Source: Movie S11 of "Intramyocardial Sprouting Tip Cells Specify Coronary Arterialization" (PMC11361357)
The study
The authors use single-cell sequencing, genetic lineage tracing and 3D imaging of mouse hearts to ask where coronary vessels sprout from and how endothelial cells become arterial or venous.

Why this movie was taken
It adds live imaging to a description from fixed hearts. An explanted E12.5 PdgfbCreERT;R26mTmG mouse heart is filmed, magnified at the sprouting front of the subepicardial plexus derived from the sinus venosus, on the right ventricle. After tamoxifen (given 24 h before the analysed time point in this line), cells with Pdgfb-driven Cre activity switch on membrane GFP; Pdgfb is a known tip cell marker. GFP is shown in inverted grey, so labelled cells are black; unlabelled tissue is not visible. Single panel. The printed clock runs from 00:00 to 16:50, read as hours:minutes; 102 frames, so about 10 min per frame. Scale is not stated. Blue and red open arrowheads were added by the authors; their meaning is not explained in the text available.

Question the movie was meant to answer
How do GFP-labelled cells at and around the plexus front behave over time, in shape, position and relation to one another?

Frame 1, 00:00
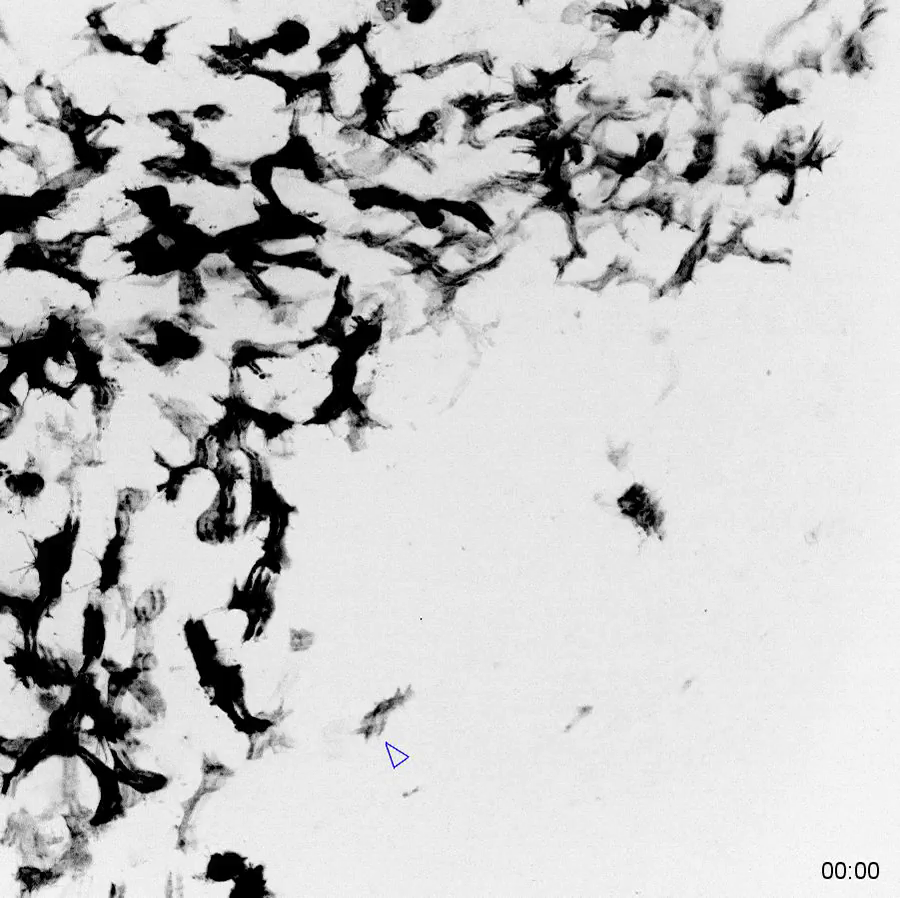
The subepicardial plexus is advancing over the right ventricle as a sheet of endothelial sprouts, caught here mid-expansion. From other work, sinus venosus endothelium spreads beneath the epicardium from the dorsal side of the heart, drawn by signals such as VEGF-C; tip cells lead with filopodia, followers keep contact through junctions, and branches fuse into loops that are later remodelled into arteries, capillaries and veins. Membrane GFP marks cells with Pdgfb-driven Cre activity, and their descendants. Because labelling extends far behind the edge, it cannot by itself identify current tip cells.

In this frame the labelled endothelium forms a branched mesh with closed loops. Many cells bear fine filopodia, both at the edge and inside the plexus, so protrusive activity is not confined to the leading row. Ahead of the front, a few GFP-positive cells lie apart: a compact, ragged one, and smaller elongated ones, including the cell the authors mark. They may have detached from the plexus, belong to another endothelial or blood-island-like source, or connect through unlabelled cells, since unlabelled tissue is invisible. One frame cannot decide; the film will test whether such cells migrate, and whether they leave or join the plexus.

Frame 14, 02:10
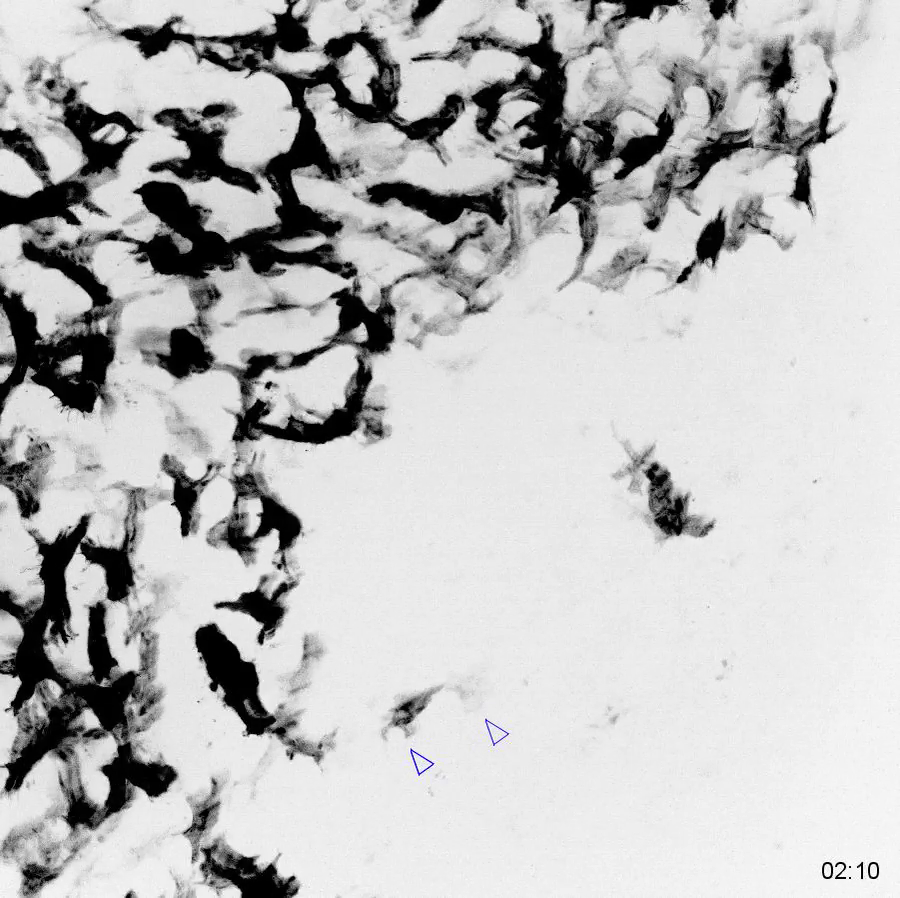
The plexus is remodelling its connections faster than it is advancing. Near the inner corner of the front, loosely joined, spiky cells have consolidated into a smoother, nearly continuous loop. Meanwhile the broad link from this loop's corner to the cell clusters farther along the front has thinned to fine strands, and the nearest cluster has partly split, opening gaps in the mesh. This suggests junctional rearrangement and cell shape change, with contacts being gained and lost together.

The isolated cells stay separate. The marked cell and the compact group shift the same way by almost the same amount, about twice as far as the inner-corner plexus but about as far sideways as the upper front. This fits uneven movement of the explanted tissue better than independent migration. Their shapes do change: the compact group elongates and spreads a broad protrusion on the side away from the plexus, while the faint cell beside it becomes star-shaped with fine processes. From about 01:30 a second, faint cell is marked just ahead of the first marked one; it may be gaining GFP or entering focus. A plexus sprout has extended toward this pair, but no contact is visible.

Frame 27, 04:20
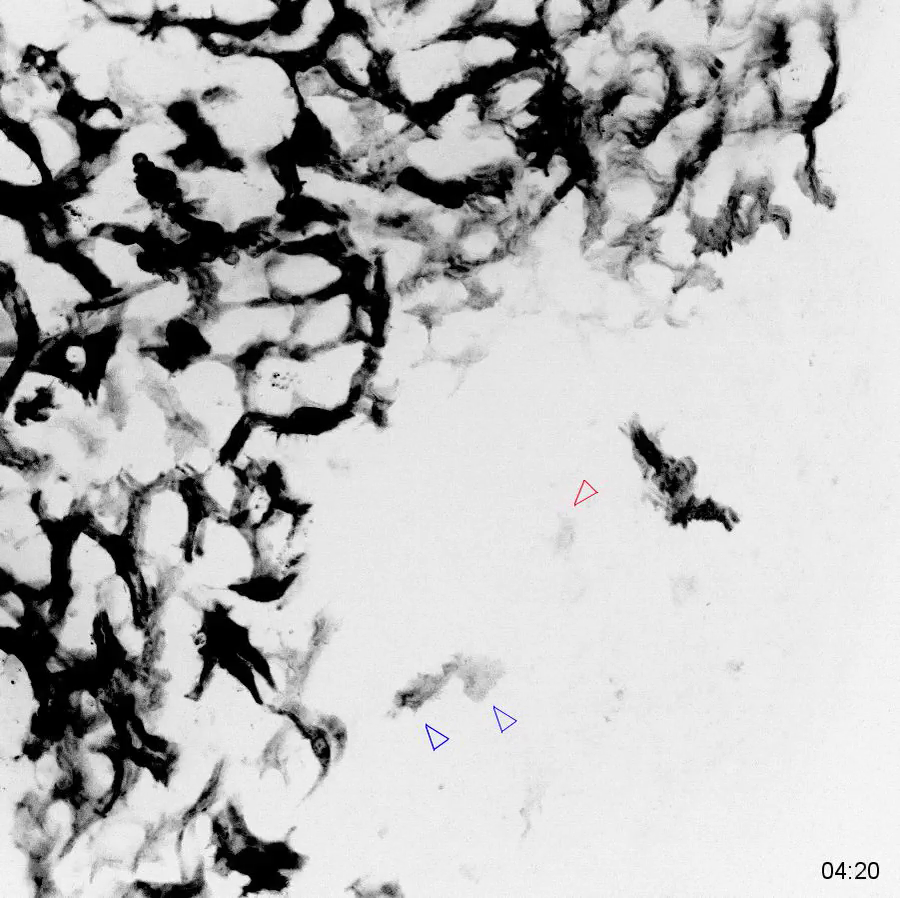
The isolated GFP-positive cells are linking to one another before any visibly joins the plexus. The two cells marked earlier meet in a continuous arch from about 02:50, and the second becomes broader and more strongly labelled. Near the compact group, the star-shaped cell has thickened and aligned with it, forming one jointed chain. Such contacts could begin small vessel segments that a plexus later captures, but membrane GFP cannot show junctions or a lumen.

From about 03:30 the authors mark another faint cell (red arrowhead), between this chain and the plexus, and from about 02:30 a pale cell is visible on its own just ahead of the inner corner. Neither is seen travelling there, so both are probably accumulating GFP or coming into focus.

In the plexus, the upper front gains a fringe of faint, branched cells, while struts behind it consolidate into ladder-like loops. The inner-corner loop loses its last strands to the mesh farther along the front by about 02:50, then extends a new process toward it. The sprout near the marked pair bends sideways and joins the pale cell beside it; its tip has scarcely approached them, suggesting lateral connection rather than directed pursuit.

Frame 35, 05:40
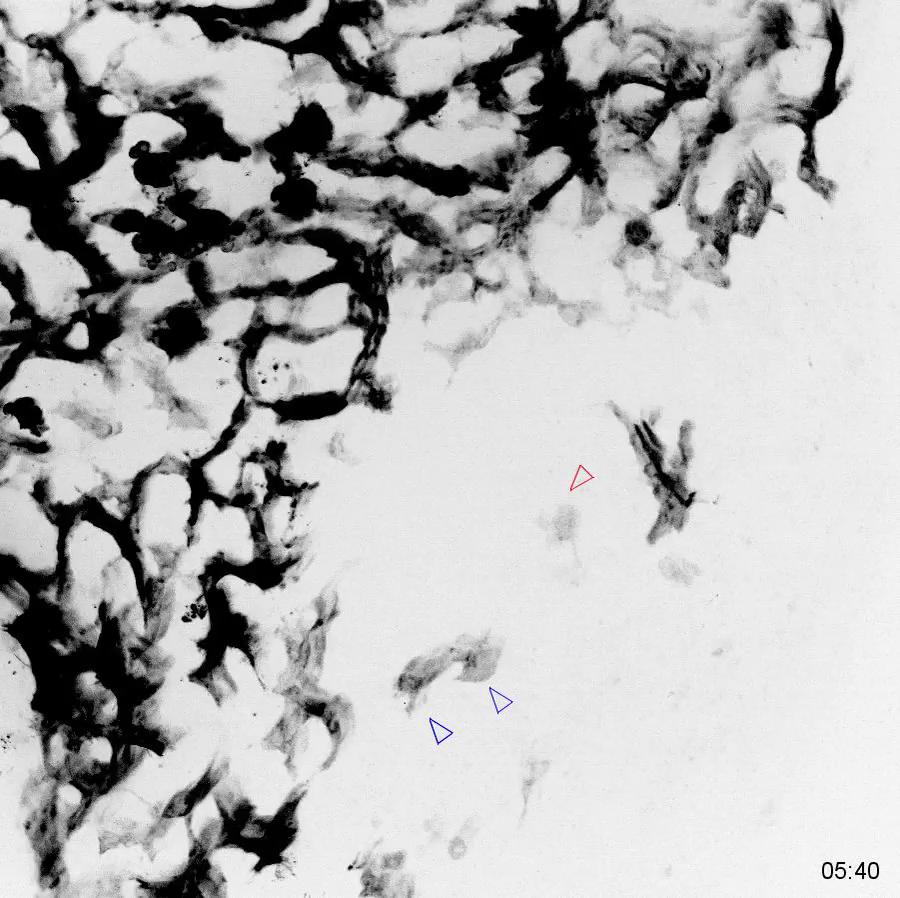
The plexus is closing a gap by anastomosis, rejoining two parts of its mesh just behind the front that were linked at the start and had come apart by about 02:50. The process from the inner-corner loop lengthens and thins as it reaches the neighbouring mesh, and by about 05:30 a continuous labelled strand spans the gap. The spiky cell farther along the front likewise becomes tied to the mesh above it. Such bridges would add flow routes, but a lumen cannot be seen.

Ahead of the corner, the pale cell that appeared on its own is now touched by fine processes from the plexus fringe (about 04:50) and sends one back, so an isolated cell makes a first, slender contact with the plexus.

The compact group remodels rather than migrates: its side arm withdraws by about 05:00, then it narrows into a forked bundle with new processes. The linked pair keeps its arch, still apart from the plexus. The red-marked cell stays in place but gains signal and fine processes, as other faint cells do, favouring GFP accumulation or a focus change over arrival by migration. A rounded, strongly labelled cell appears in the upper front at about 05:30, possibly preparing to divide.

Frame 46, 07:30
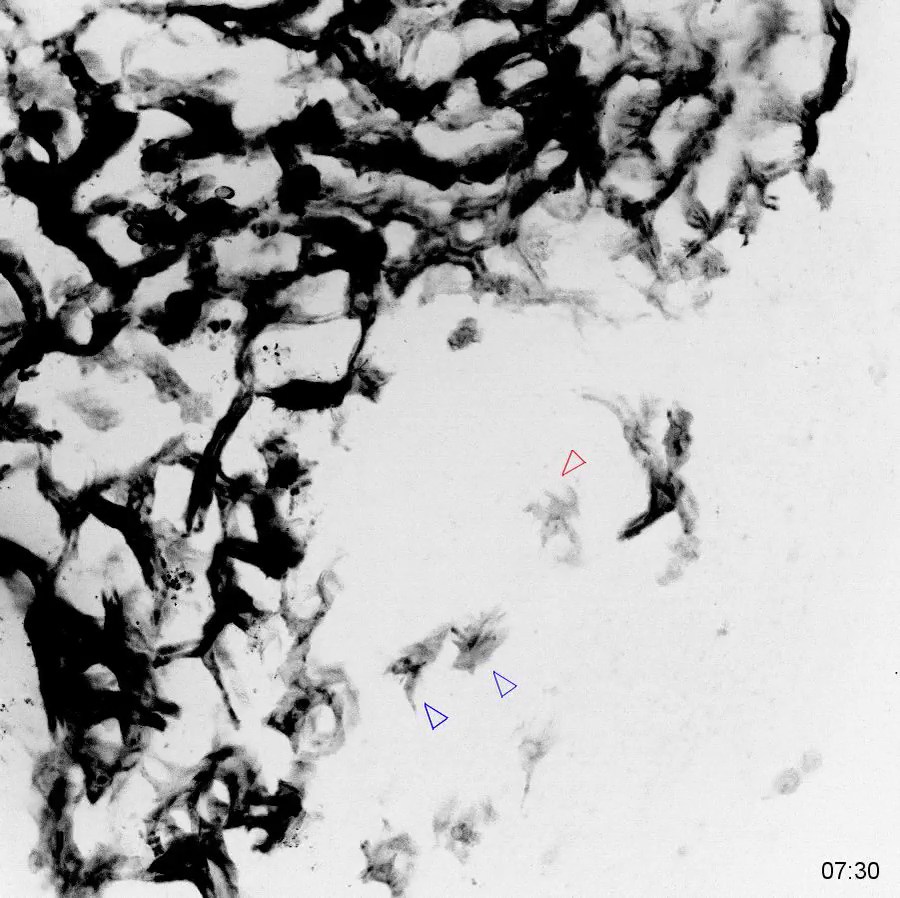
The plexus is strengthening its new bridge and adding struts beside it. The strand from the inner-corner loop thickens, reaches deeper into the neighbouring mesh and from about 06:10 often shows two labelled edges around a paler core. An opening lumen or two cells aligned side by side could produce this, but the pattern comes and goes between frames, so motion during scanning is also possible. Next to it, a cell already tied to the ring-like cluster raises new processes from about 06:00. They reach that cluster by about 06:50 and form a second strut beside the first, which persists, enclosing a small opening.

Just ahead of the corner, the pale cell that had made slender contact with the fringe withdraws its processes by about 06:50 and rounds up with stronger signal by 07:10. Because it was first seen on its own, this is the loss of a new contact rather than a plexus cell breaking away; rounding could precede division, or reflect retraction or damage. The upper-front rounded cell is no longer distinguishable, and no daughters can be identified.

The linked pair narrows at its contact but stays joined by a thin process. The compact group extends branches and touches the faint cell beyond it. The red-marked cell becomes star-shaped without travelling.

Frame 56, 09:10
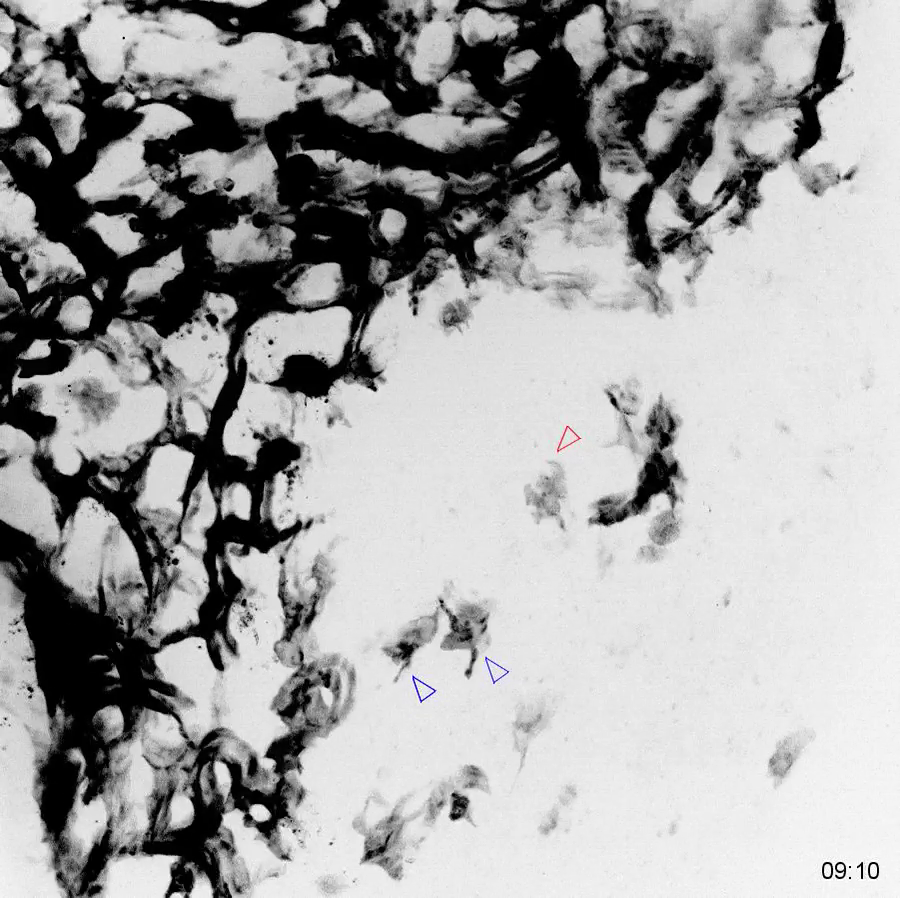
The plexus behind the front is subdividing its mesh into smaller loops, adding cross-links faster than it gains ground. The bridge from the inner corner stays connected as it narrows. By 08:20 pale cells in the large gap beside it become a web reaching the strand, and by 08:50 thick rungs tie its other side to the neighbouring cluster, enclosing new openings. That cluster also sends a short branch outward, still well short of the marked cells. New loops probably arise by lateral contact between neighbours, though splitting of broad cells could look similar.

One older loop opens at the same time: the thick cell forming the lower wall of the inner-corner loop lets go of the bridge at about 08:10 and tapers to a free end, while its other end stays attached at the front. Loop gain and loop loss therefore run side by side.

The isolated cells keep making contacts locally. The marked pair stays linked by a thin process, and two cells farther along the front join in an arch by 09:10. The compact group withdraws its long arm and thickens. The red-marked cell contracts its processes but moves little beyond shared tissue drift. The rounded cell near the corner regains spikes without visibly dividing, favouring temporary retraction over division or death.

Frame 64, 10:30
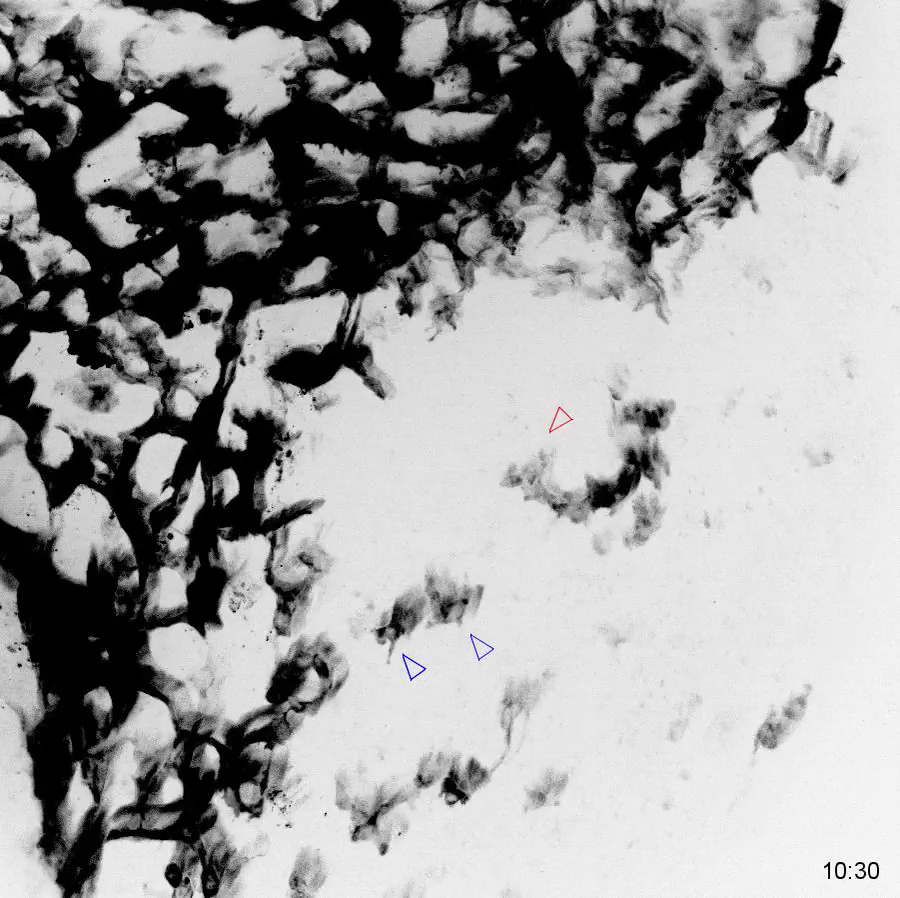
The isolated GFP-positive cells are assembling into multicellular chains before visibly joining the plexus. The red-marked cell and compact group close the gap between them through processes and changes of shape: they remain narrowly apart at about 10:00, meet by 10:20 and form a continuous crescent by 10:30. The blue-marked pair parts from about 09:30 to 10:10, when the second cell contracts into a spiky star, and is touching again by 10:30, so its contact is reversible. Farther along the front a faint cell extends a long process to the neighbouring arch. Since the marked cells otherwise shift largely with the nearby plexus, local reaching and spreading explain these links better than long-range migration. The chains could prefigure vessel segments, but stable junctions and lumens remain unproven.

The plexus also recruits at close range: the spiky cell ahead of the inner corner reaches the fringe again with a process and touches it by about 10:20. Next to it, the spiky tuft on the outer corner of the opened loop becomes a blunt sprout by about 10:00. Deeper in, processes reach across a gap to the lower mesh, while the ring-shaped cell group at the edge loosens its upper contact but keeps its lower one.

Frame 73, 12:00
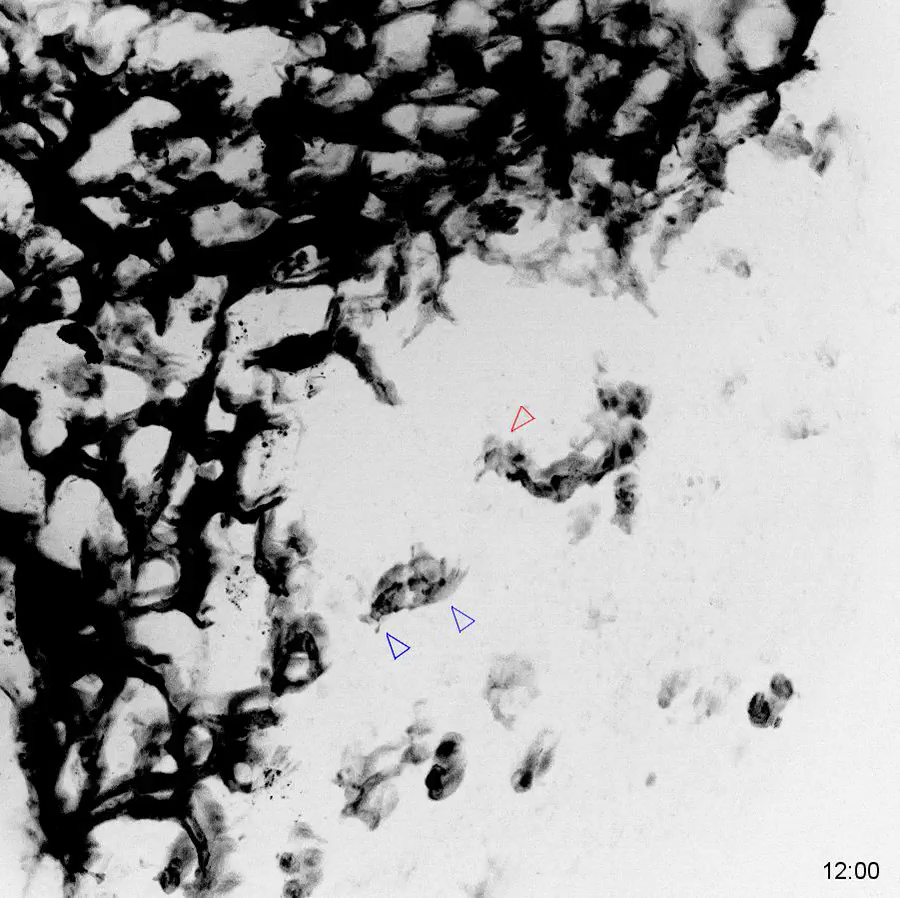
The isolated GFP-positive cells are compacting into small multicellular structures, still without visibly joining the plexus. The blue-marked pair shortens, broadens its contact and becomes one cluster in which separate cells are hard to distinguish. The red-marked crescent stays continuous and its edges smooth. Pale spaces enclosed in both groups might be early lumens, but gaps between cells or large vacuoles would look the same. Both groups still shift roughly with the nearby plexus, again favouring local assembly over migration.

Contacts farther along the front are less durable: the long process reaching the arch is lost by about 11:20, and the arch breaks up as one of its cells rounds. That cell and another far ahead look compact and two-lobed by 12:00, but the lobes separate and merge between frames and a third cell nearby is doubled in a similar direction. Two adjoining cells, or tissue motion during scanning, explain this better than division.

In the plexus, the blunt sprout lengthens outward against the tissue drift, while the spiky cell now joined to the fringe forms a forked tip. The edge ring persists, and a faint strand again reaches it from above.

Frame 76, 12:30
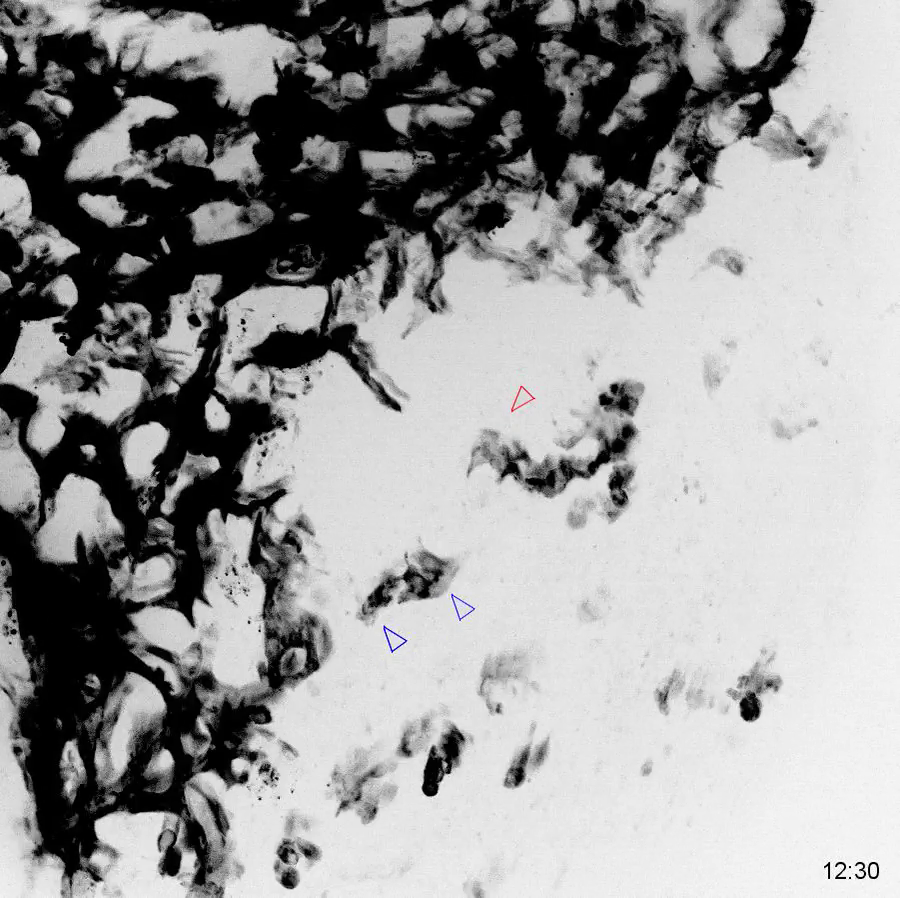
The plexus edge is closing a gap between neighbouring endothelial groups. Spiky cells above the edge ring send processes down from about 12:10, and by 12:30 a thin, broad bridge joins them to it. The ring's wall spreads as its opening shrinks, so the faint strand noted earlier has become a wider contact.

The two-lobed cell by the former arch resolves into two bodies by 12:10, which then lengthen unequally; the one farther ahead also separates into two, then shows a rounded body beside a spreading, spiky one. A third cell between them is split along nearly the same line in the same frames, so motion during scanning probably contributes. Without a nuclear marker, this is not evidence of division.

The blunt sprout tapers to a point but gains little more ground. Its pale core could be an early lumen, the space between aligned cells or the same doubling. The blue-marked cluster narrows and its pale spaces become less distinct, weakening the lumen reading there. The red-marked crescent stays continuous and spreads a forked foot toward the plexus without reaching it.

